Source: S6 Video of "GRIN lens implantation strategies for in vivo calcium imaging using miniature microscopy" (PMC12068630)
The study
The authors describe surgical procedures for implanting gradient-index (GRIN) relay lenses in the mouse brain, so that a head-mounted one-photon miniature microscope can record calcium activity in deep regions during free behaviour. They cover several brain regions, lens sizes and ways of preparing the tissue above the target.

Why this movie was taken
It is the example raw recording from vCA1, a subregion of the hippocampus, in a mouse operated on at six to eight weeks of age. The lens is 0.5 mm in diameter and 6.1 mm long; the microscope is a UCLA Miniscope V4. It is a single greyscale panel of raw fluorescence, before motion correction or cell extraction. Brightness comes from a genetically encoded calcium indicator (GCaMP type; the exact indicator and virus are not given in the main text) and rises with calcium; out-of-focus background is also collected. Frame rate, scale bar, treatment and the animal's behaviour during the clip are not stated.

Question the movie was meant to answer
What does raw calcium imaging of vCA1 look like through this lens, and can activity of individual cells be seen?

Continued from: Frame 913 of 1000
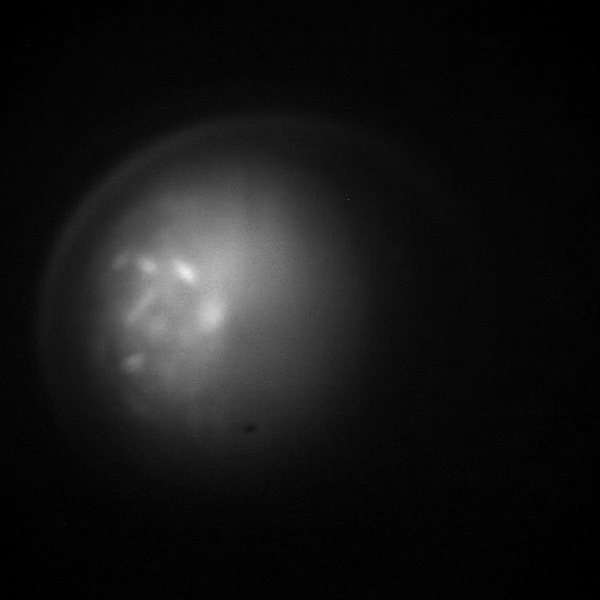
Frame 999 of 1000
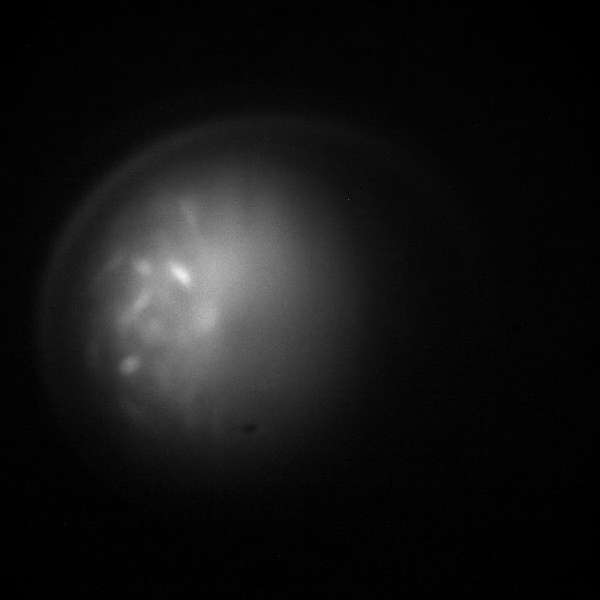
The calcium signal in the inner part of the cluster decays while the source lower down keeps rising and a streak lights up at a site active at the start. The recently recruited compact signal fades smoothly from the outset and has lost about a third of its contrast by the end, as expected if firing tapers and clearance overtakes entry. The inner oval remains the brightest soma, still gaining early and then levelling off, so its calcium probably stays high. The small source lower down strengthens until almost the end and overtakes all others relative to its own darker surroundings, so its firing probably continues. The edge-side neuron softens a little.

Late on, a thin slanted streak emerges beyond the inner cell, on the side away from the cluster, and strengthens to the end. It overlaps the place where a shorter source glowed at the start and then faded, so the same cell or its dendrite may be active again, though an adjoining cell is possible. The tissue had passed through nearly the same lateral position earlier, with the compact signal brighter and the streak absent, so sideways motion alone cannot explain either change, though slow axial drift could contribute. Individual cells can therefore be followed in this raw recording, but small brightness changes need motion correction before being read as spiking.

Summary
In vCA1 neurons, spikes admit calcium, GCaMP brightens as it binds it, and clearance dims it again. Frames are the only clock here, since the frame rate is not stated. Two somata stood out at frame 1. The one nearer the rim faded, while a faint neighbour beside the inner cell climbed from about frame 60 to become the brightest source by 217 (the edge-side neuron). It then decayed slowly until about 515. A broad source flared near 90 and again near 290, and the inner cell faded from about 270 into the haze by 597. From 465 to 540, rim-side, compact, lower and edge-side sources rose one after another. A different broad source, farther inward, peaked near 745, as the inner cell and a low source returned. By about 870 the inner site led; a compact inward signal peaked near 903, and a lower source and a slanted streak stood out by 999.

The tissue slid beneath a fixed lens throughout, three to five times more vigorously per image between about 600 and 820 than during most of the rest. The largest jolt, at 817, covered about one and a half soma lengths. Several abrupt brightness changes followed this movement, so they were probably focus or light collection rather than spiking.

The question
The movie answers largely yes for cells, with limits. Raw vCA1 imaging shows a few cell-sized sources over strong haze, mostly in one half of the field, with obvious tissue motion. Activity in individual cells is well supported: neighbours rose and fell at different times while the tissue was nearly steady (frames 60 to 560), the early broad source twice rose faster than it fell, and the edge-side neuron rose twice without changing shape. Persistent haze and late bright cells argue against simple bleaching. Slow axial drift remains possible, and frames 611 and 817 show motion imitating activity. Spike timing and cell type cannot be read here.

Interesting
1. The active set turns over, yet some sites return. The edge-side neuron and the early broad source each fired up twice in the same place, the firmest recurrences. The last streak and the low source that returned near 720 only overlap sites lit at frame 1, with small offsets, so neighbours could be involved. Recurring input could re-recruit the same neurons. Confidence is fairly high for those two, low for cause; motion-corrected traces aligned to behaviour would test it.

2. Neighbouring cells move by different amounts and focus at opposite positions. They probably lie at different depths in soft, deforming tissue. I am confident in the uneven movement, less so in its cause. Head acceleration, breathing and pulse recordings could identify the driver; a focal series or two-photon stack could map depth.

3. The inner site changes identity or depth. Around 740 to 800 its position still matches the early inner cell, but after about 840 it is a narrow, tilted oval roughly a quarter of a soma length nearer the edge-side neuron. That neuron keeps its shape, so a field-wide focus or astigmatism change is an incomplete explanation; an overlapping neighbour or a local depth change fits better. Confidence in the shift is high, in its cause low. Cell extraction after motion correction, refocusing and later histology would separate these.

